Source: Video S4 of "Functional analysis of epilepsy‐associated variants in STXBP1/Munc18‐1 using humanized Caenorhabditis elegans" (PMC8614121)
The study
The authors make a CRISPR null allele of the worm gene unc-18 (ulv12), put in human STXBP1, wild-type or with one of eight patient missense variants, under the unc-18 promoter, and test locomotion, pharyngeal pumping, drug-induced convulsions and expression.

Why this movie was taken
It illustrates crawling on an agar plate, the setting of the body bend assay (one bend is a complete sinusoidal movement and back). The strain is most likely unc-18(ulv12) expressing human STXBP1 V84D. Transgenes are on extrachromosomal arrays, which are generally not inherited by every offspring, so animals in view may differ in genotype. Single-panel transmitted-light view; no fluorescence is shown. There is no printed clock or scale bar; 720 frames, with real timing not stated. Worms are kept at 20°C.

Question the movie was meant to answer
How do worms of this strain move on a solid surface?

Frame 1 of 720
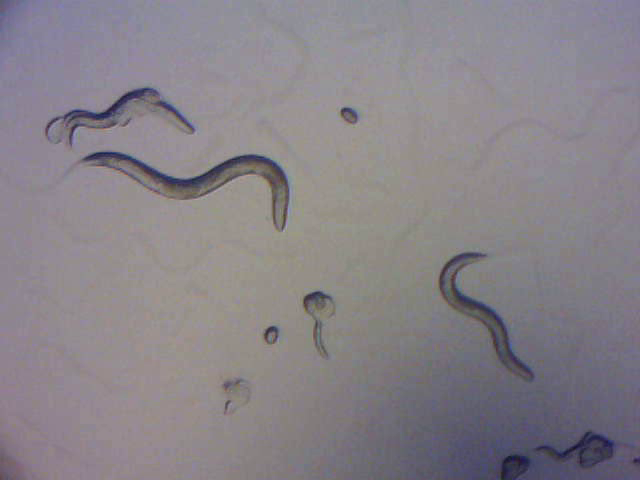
The system is the motor circuit of *C. elegans*, which turns synaptic release into crawling. In wild-type worms, cholinergic motor neurons contract body-wall muscle on one side while GABAergic neurons relax the opposite side. The alternating dorsal and ventral bends travel along the body and push against the agar, so the animal, lying on its side, moves in a sinusoid. UNC-18, the worm Munc18-1, binds syntaxin and helps assemble the SNARE complex that fuses vesicles at these synapses; nulls are nearly paralysed. The experiment asks how much movement human STXBP1, probably V84D, restores.

Two intact worms hold smooth, alternating bends, so their muscles can produce the crawling posture, although one frame cannot show that a wave is travelling. The blunt end is probably the head and the tapering end the tail. Faint grooves run from both tails and others cross the agar, so animals have crawled here, though which ones, and when, is unknown. Judged against the two egg-like ovals, the larger worm is probably near adulthood and the smaller a mid-to-late larva, so size may affect any comparison. The crumpled and coiled bodies nearby could be carcasses, immobile array-negative siblings or debris; motion will help separate these.

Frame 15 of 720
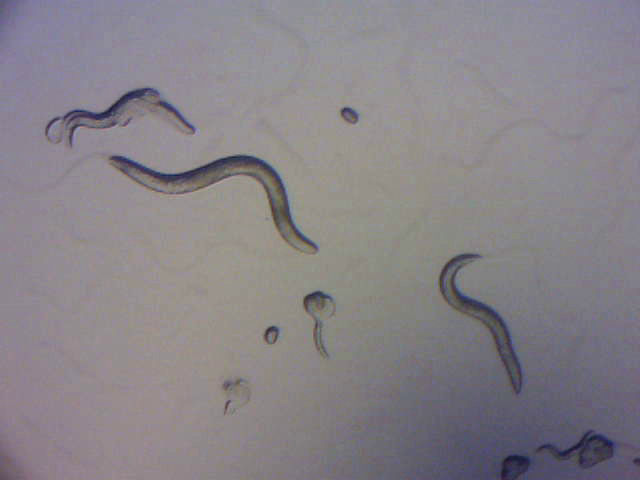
The larger worm is crawling forward, so synaptic release in this animal is enough to drive a travelling wave. Its blunt end leads and swings from the existing bend into one of opposite curvature, while the older bends stay almost in place on the agar, drifting slightly rearward, as the body slides through them. Contraction is therefore passing from head to tail, and the tail leaves a groove along the path it just vacated. This supports the earlier head and tail assignment. Probably, head motor circuits start each bend and stretch-sensitive motor neurons pass it back, as known from other work.

The smaller worm mostly reorients its anterior body, swinging its head sideways while its tail advances only slightly. Its head and neck muscles are active, but this is too brief to call a propulsion defect.

The crumpled body beside the larger worm curls its blunt free end downward, then straightens it again, without moving its trunk. Nothing touches that end, so this is probably a living worm with very little movement. The other crumpled bodies do not visibly move, which fits carcasses, debris or paralysis. Without real timing, the speed cannot be compared with wild type.

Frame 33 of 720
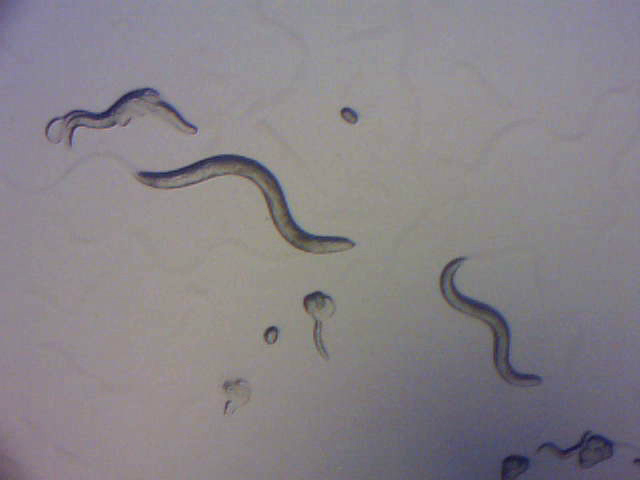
Both worms now show a forward wave running from head to tail. In the larger animal, the head completes its swing and the bend it began is now a full curve behind the head. The next bend back barely shifts on the agar as the body slides through it, and the curve nearest the tail flattens as the tail leaves it. The head tip then starts to straighten, probably as its muscles begin to reverse sides.

The smaller worm is also propelling itself: its head curls into a new bend while its tail tip draws forward around the hooked rear curve. This revises my reading that it was mostly reorienting. Each animal's synapses therefore support alternating contraction, though half a cycle cannot tell us how complete the rescue is.

The crumpled body near the larger worm's tail moves its free end again, this time curving it to the opposite side from its last bend while the trunk stays put. Bending in both directions strengthens the case for a living, nearly paralysed worm; the other crumpled bodies stay still.

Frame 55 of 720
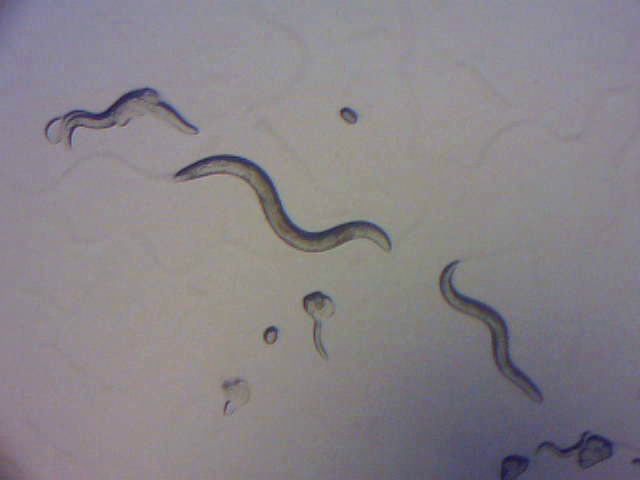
The larger worm's head motor circuit reverses sides, adding another half-wave to its crawl. The head first deepens the bend it was making, then curls the opposite way, so what I read earlier as the start of reversal was premature. The established mid-body curves stay nearly fixed on the agar while the tail slides forward into the rear one, again leaving a groove. Little slip means that muscle contraction is being converted into forward progress. The alternation implies that excitation is switching between opposing muscles, probably with GABAergic relaxation on the other side, though the movie cannot separate the two.

The smaller worm uncurls its head and swings it sideways, but its rear curve stays put and its tail draws forward only slightly. It advances less than the larger worm, even relative to body length. Pausing, body size, transgene loss or weaker rescue could each explain this.

The crumpled body near the larger worm straightens its free end and then bends it outward once more, so its movement is recurring rather than a single twitch. Its bending reaches no further than that end.

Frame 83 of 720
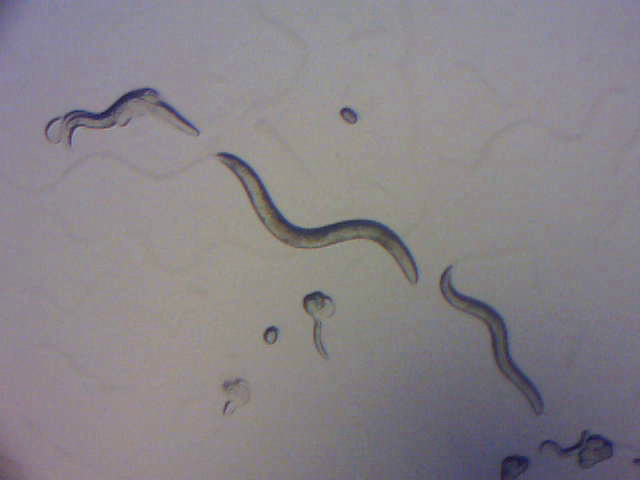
The larger worm keeps crawling forward while its head makes a small excursion within one continuing bend. The head first curls further into its current bend, then swings partway out while still advancing, without crossing to the other side. The curve behind the head and the mid-body trough stay nearly fixed on the agar as the body slides through, and the tail straightens out of the rearmost curve. Bends formed at the front are thus being passed back and lost at the tail, so alternating muscle contraction is sustained. A small head movement riding on the slower body wave would fit; the tip's slight turn back at the end is too small to call a new bend.

In the smaller worm, the head swings to one side and returns, while the trunk keeps its shape and the animal creeps forward only slightly. Head muscles are driven by nerve-ring motor neurons and most trunk muscles by ventral-cord motor neurons. Head exploration with weak or slowed trunk drive is therefore plausible, though a normal slow spell is equally possible.

The free end of the nearest crumpled body eases from its bend toward straight; the other bodies show no clear movement.

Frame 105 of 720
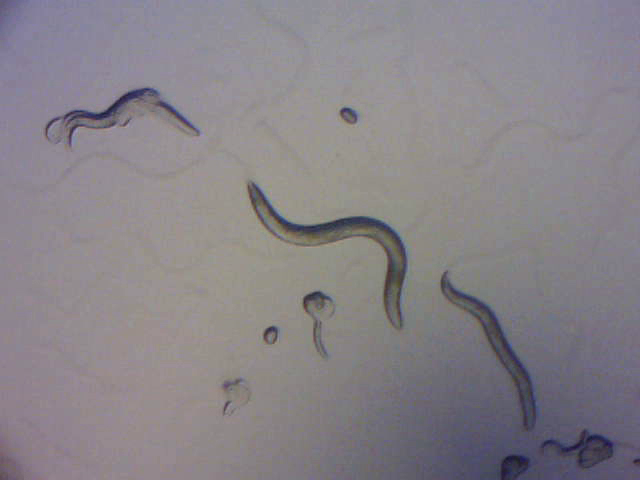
The larger worm keeps its crawling wave going by curling its head strongly into the bend behind it, then switching its head and neck to the opposite side. The new counter-bend is clear just behind the head by the end. Meanwhile the mid-body trough stays almost in place on the agar as the trunk slides through it, and the tail follows, leaving a fresh groove. Anterior muscle activity is still coupled to propulsion along the whole body.

The smaller worm's trunk does change shape now. Its anterior half unbends and its head swings sideways, while the hooked tail scarcely moves. Its trunk muscles can thus change tone, but without passing a clear wave to the tail, which fits weak coordination or an ordinary slow spell. The crumpled body that flexed earlier hardly moves its free end here, so its activity is intermittent.

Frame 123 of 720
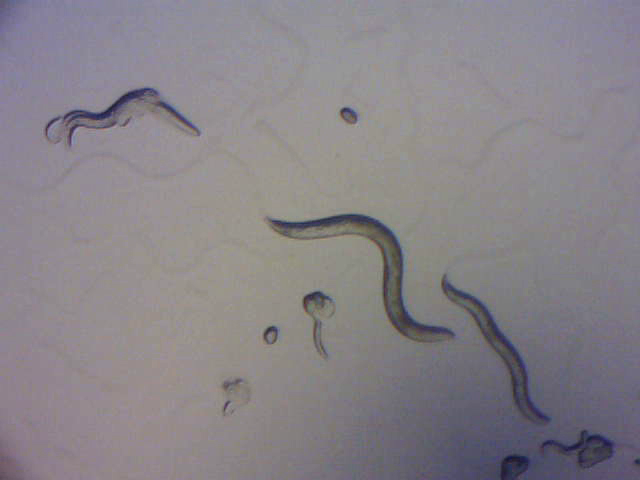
The larger worm's anterior muscles keep contracting on the side they switched to last time, so the small counter-bend becomes a deep curve behind the head. The head sweeps through it in one smooth, continuous swing, without the partial excursions seen earlier. The next bend back holds nearly the same place on the agar while the trunk slides around it, and the rearmost trough straightens as the tail draws forward out of it. The wave is therefore still renewed at the head and lost at the tail, with little slip. In the body bend assay this would count as only part of one bend, since the swing back has not begun.

The smaller worm's head also turns to a new side, putting a shallow curve into its anterior body. Its tail hardly advances, so this looks like bending with little propulsion. Since the start its tail has advanced only about 0.2 body lengths per 100 frames, against about 0.7 for the larger worm. Slow crawling, size or weaker rescue remain possible. The crumpled body at the larger worm's starting place stays almost still in this interval.

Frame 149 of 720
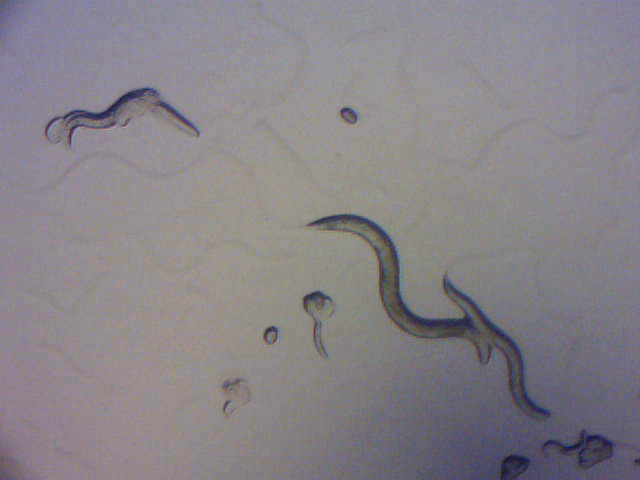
The larger worm's motor circuit keeps driving forward crawling as its head runs into the smaller worm's flank and slides along it. Before contact the head deepens its existing curve; at contact the tip turns sharply the opposite way and reappears on the same, near side of the neighbour, so it never crosses. The neighbour's body probably deflected the head passively, although the timing also fits the return swing missing from the last note. The established trunk bends barely shift on the agar while the tail slides forward along its groove at an unchanged pace, so the wave keeps propelling it.

In other work, nose touch excites sensory neurons such as ASH and FLP, which can trigger reversal through backward command interneurons. No reversal occurs here, but contact with a soft neighbour is not a controlled touch test, so it does not show a sensory defect.

The smaller worm makes small head turns while its tail stays in place. It neither escapes nor is pushed far, consistent with its weak propulsion or a normal pause. The crumpled bodies show little movement.

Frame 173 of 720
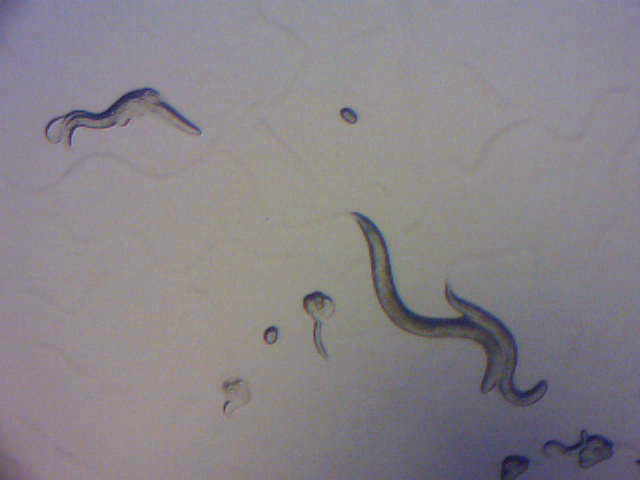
The larger worm's motor circuit keeps the forward wave running through the contact. The head bend seen emerging beside the neighbour grows into a full curve as more of the anterior body slides into it, while the mid-body trough stays almost fixed on the agar. The tail draws forward and the rearmost arch straightens. The growth of this bend favours an active return swing over brief deflection, but the neck now lies along the smaller worm's flank, which could still guide it. In other work, surface-tension forces in the thin water film press neighbouring worms together.

The smaller worm's head and neck muscles now produce its clearest bend yet: the head swings around smoothly into a deep hook, and the curve behind it sharpens. Its tail creeps forward only slightly. The front is therefore capable of strong bending, though pressure from the larger animal may contribute to the trunk curve, and touch could have prompted the movement. Neither worm reverses. The crumpled body left behind at the larger worm's starting place flexes its free end slightly again.

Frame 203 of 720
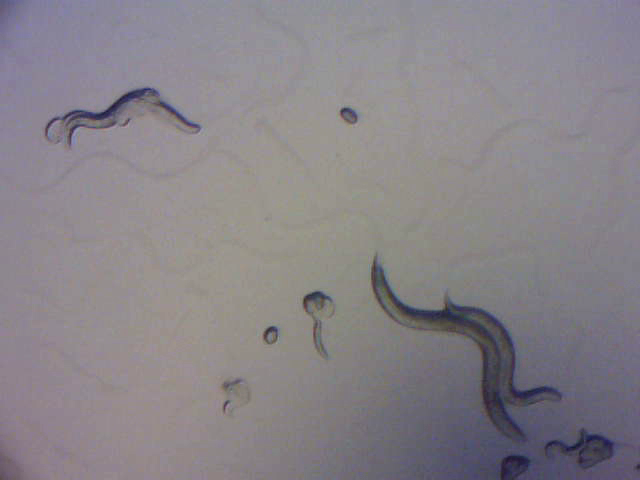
The larger worm's motor circuit keeps producing forward thrust while the animal slides along its neighbour's near flank, so prolonged contact does not interrupt the wave. Its head extends past the smaller worm's trunk, straightens, then turns the opposite way, beginning another bend. The bends behind stay nearly fixed on the agar as the tail advances and leaves a fresh groove.

The smaller worm opens its deep head hook early, probably as the contracted side relaxes, then nearly stops. Its rear trunk first comes flush against the larger body, with only a slight tail advance. Capillary attraction could contribute, but the tail then holds its place as the neighbour slides past, so it is not simply dragged along.

The most distant crumpled body bends its free tip outward again, more strongly than before. The smallest crumpled body now holds its end in a tighter curl than at the start. The body ahead of the larger worm has slowly drawn in and curled its slender free end, before anything touches it. Slow, independent movement in several bodies favours living, nearly paralysed worms over carcasses.

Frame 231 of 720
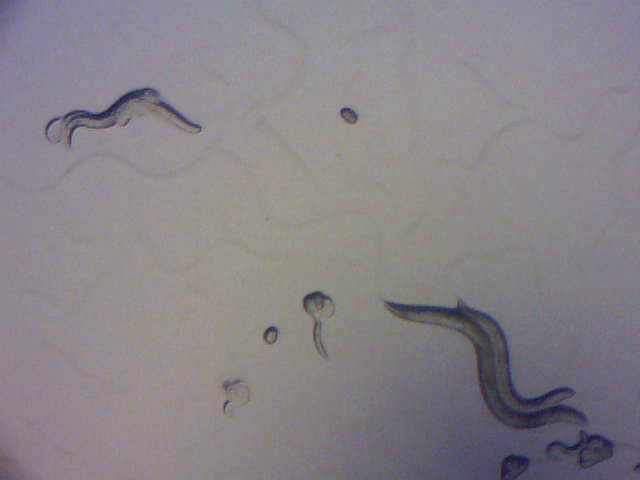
The larger worm's motor circuit completes another half-wave: the turn begun at the head last time becomes a deep bend, and the tip tilts back only slightly at the end. The bend behind it stays nearly fixed on the agar while the tail draws steadily forward and straightens out of the rear curve, so anterior contraction still feeds whole-body thrust.

The smaller worm's head muscles switch sides, curling the head away from its neighbour and then partly relaxing. Its tail holds at first, then advances a little, less than the larger worm's even relative to body length. The two bodies now bend in nested curves. In other work, touching worms can synchronise their gaits by mechanically constraining each other, which probably contributes here. The smaller worm's trunk shape is therefore weak evidence of its own motor drive, though its free head clearly moves actively.

The distant crumpled body swings its free tip back and out again, a rhythm of slow local bending that never becomes a wave along its trunk.

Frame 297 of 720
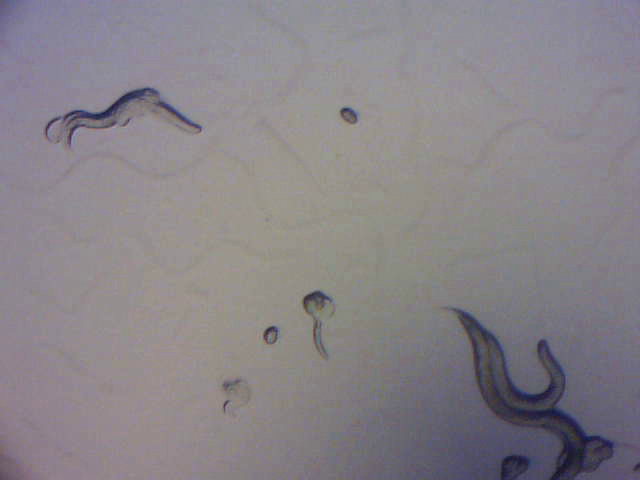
The larger worm meets an obstacle, briefly loses thrust and then pushes on. The slight tip tilt seen last time grows into a counter-bend behind the head, and the head runs into the nearby crumpled body. From about frame 241 to 261 its tail, which had been sliding forward, advances almost nothing; it then speeds up again as the head slips past and leaves the field at about frame 283. There is no reversal. Mechanical blocking could explain the stall, and so could a touch-evoked pause; the movie cannot separate them. With the head out of view, its next swing can no longer be scored.

The smaller worm now gives better evidence of its own drive. Its head first straightens along the neighbour, then swings away into a deep hook that partly opens at the tip. Because its anterior body is free of contact during this bend, its own muscles probably make it. Its tail also draws forward along the neighbour's flank, a clearer advance than before, weakening the idea that it bends with little propulsion. Surface-tension coupling to the larger worm could still help.

The bumped crumpled body's slender end, already curling before contact, is pushed aside. The distant one keeps bending and straightening its free end.

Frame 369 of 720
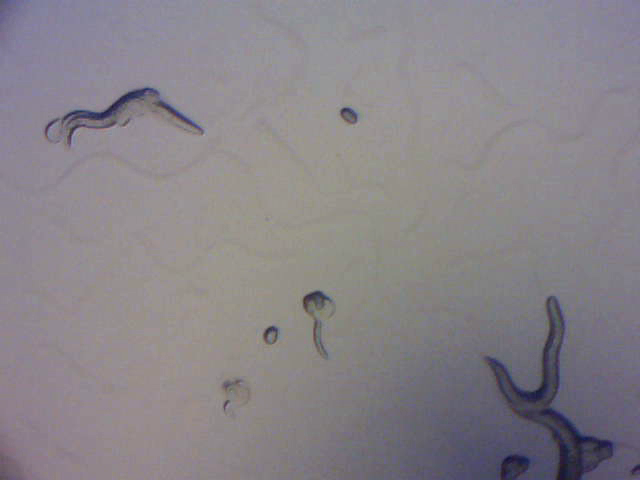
The smaller worm's motor circuit now drives clear forward crawling. Its muscles open the head hook, carry the neck through straight into a shallow bend on the other side, and turn the tip partly back by the end. Meanwhile its U-shaped trunk bend stays nearly fixed on the agar, with more body ahead of it and less behind, so the worm is sliding through its own bend. Its head moves away from the larger worm's path, so being dragged along by the neighbour is an unlikely explanation. This further weakens my early suspicion of bending without propulsion, and suggests its slower spells were not a fixed inability. The shallow new bend could reflect exploratory steering or weak drive.

The larger worm's tail slides past its neighbour's rear, so its wave still provides thrust even with its head out of view.

The most distant crumpled body bends its free end out and back about twice while its trunk stays fixed. Repeated bending in both directions is hard to explain by drying, so this is probably a living worm with severely limited movement. The bumped body is too covered by its neighbour to judge.

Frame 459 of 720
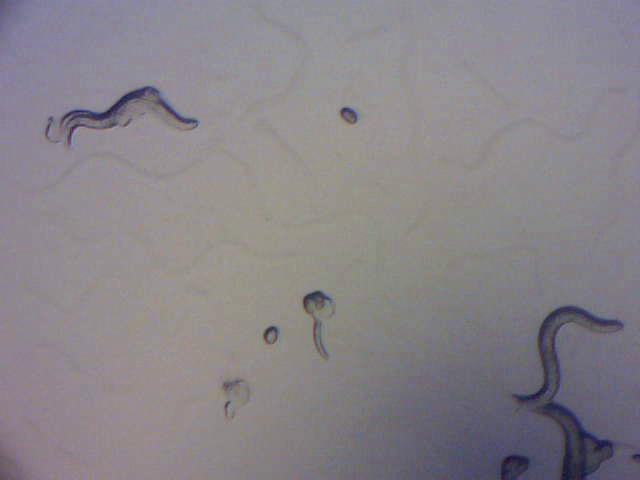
The larger worm's motor circuit switches from forward to backward crawling, the first reversal in this movie. Its tail first slides forward until almost out of view, nearly stops, then from about frame 433 re-emerges tail-first along the same path and reaches the smaller worm's tail. In other work, command interneurons such as AVA drive A-type motor neurons to send the wave from tail to head. This animal can therefore probably run both programs, but its head is out of view, so the trigger is unknown.

The smaller worm keeps crawling forward. The shallow new bend seen last time does not persist: its head straightens, then swings away into a deep bend. The U-shaped bend holds its place while the tail draws into it, so its trunk drive is now well sustained.

The most distant crumpled body makes its largest movement. Its blunt free end, probably the head, is pulled back abruptly by about half an egg length between frames 371 and 377, then creeps out and bends into a clear curve; the coiled opposite end also loosens. No other worm is near it. Quick withdrawal and renewed bending show a living, nearly paralysed worm, or more than one in a tangle. It is possibly an array-negative null sibling, though its genotype is unknown.

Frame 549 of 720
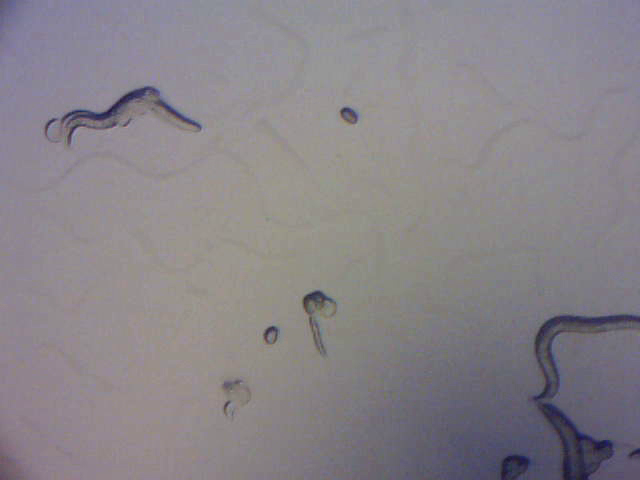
The larger worm's motor circuit ends its reversal and returns to forward crawling. The tail first backs past the smaller worm's tail and curls beyond it until about frame 487, then retraces its path and draws steadily away. In other work, this switch means that drive passes from A-type back to B-type motor neurons, so its synapses probably support both programs and the change between them. What triggered either switch is out of view.

The smaller worm keeps crawling forward despite this contact. Its head swings to one side, then back, as it leaves the field, while its tail draws into the rear bend. The bends hold their place with only a slight rearward drift, so the trunk drive is efficient. Any speeding up from tail touch cannot be judged without timing.

The most distant crumpled body straightens its free end, bends it and straightens it again, so its slow local bending continues. The crumpled body beside one oval, still until now, unbends its free end from a curve to a straight line, mostly between frames 471 and 495. It too is probably alive and nearly paralysed, with unknown genotype.

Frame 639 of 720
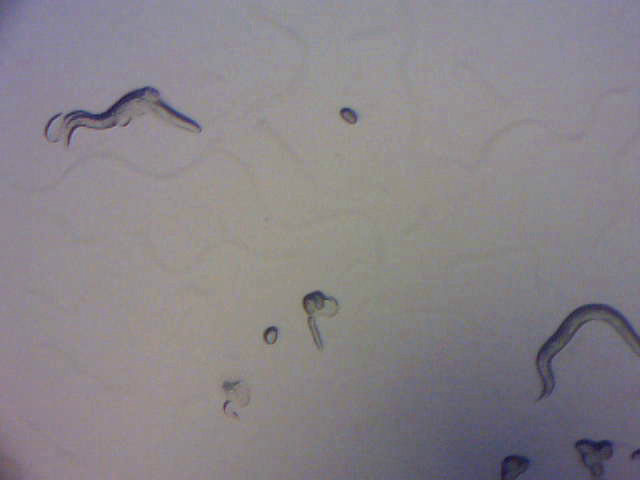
The smaller worm's forward crawl stalls, but its trunk muscles stay active. Its tail holds its place while the trunk ahead of it changes shape: a shallow dip flattens, then rises into a broad arch, mostly late in the interval, and the sharp rear curve loosens and shifts toward the tail. Muscles on opposite sides have therefore probably changed their balance of tone without producing thrust. This could be a pause, a turn or preparation for reversal; with the head out of view, none can be chosen. Last time's efficient trunk drive was thus one episode rather than a constant state, and a stall alone does not show a release defect.

The larger worm's tail, by contrast, draws steadily out of the field, so its forward drive outlasts its reversal. Its departure uncovers the bumped crumpled body, whose own movement cannot be separated from the tail leaving it.

Other crumpled bodies are active. The one beside the oval draws its free end in, the one at the larger worm's starting place bends its free end and reshapes its coil, and the smallest curls its end further. None travels, so local muscle activity persists without a propulsive wave.

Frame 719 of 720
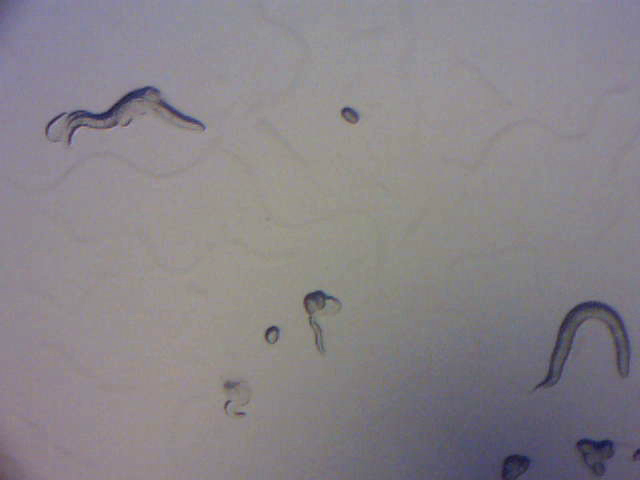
The smaller worm's body-wall muscles gather nearly the whole trunk into one deep bend while thrust stays stalled. The opposing kink near the tail unwinds first, and the arch tightens around an almost fixed apex. Its blunt head then swings back into view late and quickly, curling toward the tail, which shifts only slightly backward. Excitation is therefore probably concentrated on one side of the body. This resembles the start of a sharp reorienting turn, but a large head swing during a pause fits equally well, and no clear reversal wave appears.

The crumpled body beside one oval extends its free end a little and changes it from straight to wavy, the smallest curls its end further, and the one at the larger worm's starting place keeps flexing its free end. These are probably living worms that bend locally but cannot crawl.

Overall, two animals sustain crawling waves in episodes, so their synapses release enough transmitter for coordinated locomotion. Without timing, controls or genotypes, the degree of rescue cannot be judged.

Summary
Crawling in *C. elegans* needs neurotransmitter release at neuromuscular synapses. UNC-18, or human STXBP1 in its place, supports this release, so opposing body-wall muscles can alternate and push against the agar.

From the start the larger worm repeatedly formed bends at its head. Each bend stayed almost fixed on the agar as the body slid through, at about 0.7 body lengths per 100 frames (1–177). It met its neighbour by frame 149 and slid along its near flank without slowing or reversing. It stalled briefly (241–261) when its head met a crumpled body, then pushed on and left head-first at about frame 283. Its tail backed into view from about 433 to 487, and the animal then crawled forward again.

The smaller worm was episodic. Early on it mainly swung its head, advancing about 0.2 body lengths per 100 frames, then it crawled clearly (about 297–549). It stalled by frame 639 and finished folded into one deep bend at frame 719.

The crumpled bodies never crawled, but several moved. The one at the larger worm's starting place flexed its free end on and off throughout and pulled it back abruptly at 371–377. Others curled, straightened or drew in an end slowly. These are probably living, nearly paralysed worms.

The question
Partly answered. On agar, two worms crawl with smooth, low-slip sinusoidal waves. The larger does so almost continuously, and can reverse and resume. The smaller does so in bouts, with stalls. If they carry V84D, it restores substantial coordinated movement; if the movie is S2, they show wild-type rescue instead.

The movie cannot show how complete the rescue is. Timing, controls and genotypes are missing, both heads leave the field, and the worms differ in size. Several non-crawling bodies appear to be alive, and could be array-negative nulls or poorly rescued animals, so choosing only the good crawlers would overstate the rescue.

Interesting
1. Non-crawling bodies bend locally without a travelling wave. Repeated bending both ways and one quick withdrawal, while the egg-like ovals stay still, make life likely; null genotype is only a guess. In another plate movie from this study a lone coiled worm also shifts posture slightly without crawling. This fits residual release: *unc-18* nulls are severely impaired in locomotion but viable (PMC10697816). Test: touch each one, image pharyngeal pumping and genotype it for the array.

2. The larger worm neither slowed nor reversed at contact with its neighbour, stalled at contact with a crumpled body, and reversed only later, with its head out of view. Gentle contact may fall below the escape threshold, or touch signalling may be weakened; the stall may be simple blocking. The behaviour is clear, but its cause is very uncertain. Test: calibrated nose touch with wild-type and null controls, plus AVA calcium imaging.

3. The smaller worm switches between head swinging, crawling and stalling. This could reflect normal behavioural states, or trunk synapses that sustain release less well than head synapses. The switching is fairly certain; a synaptic cause is speculative. Test: track stage-matched, genotyped worms for longer while imaging muscle calcium, and measure evoked release at trunk neuromuscular junctions.

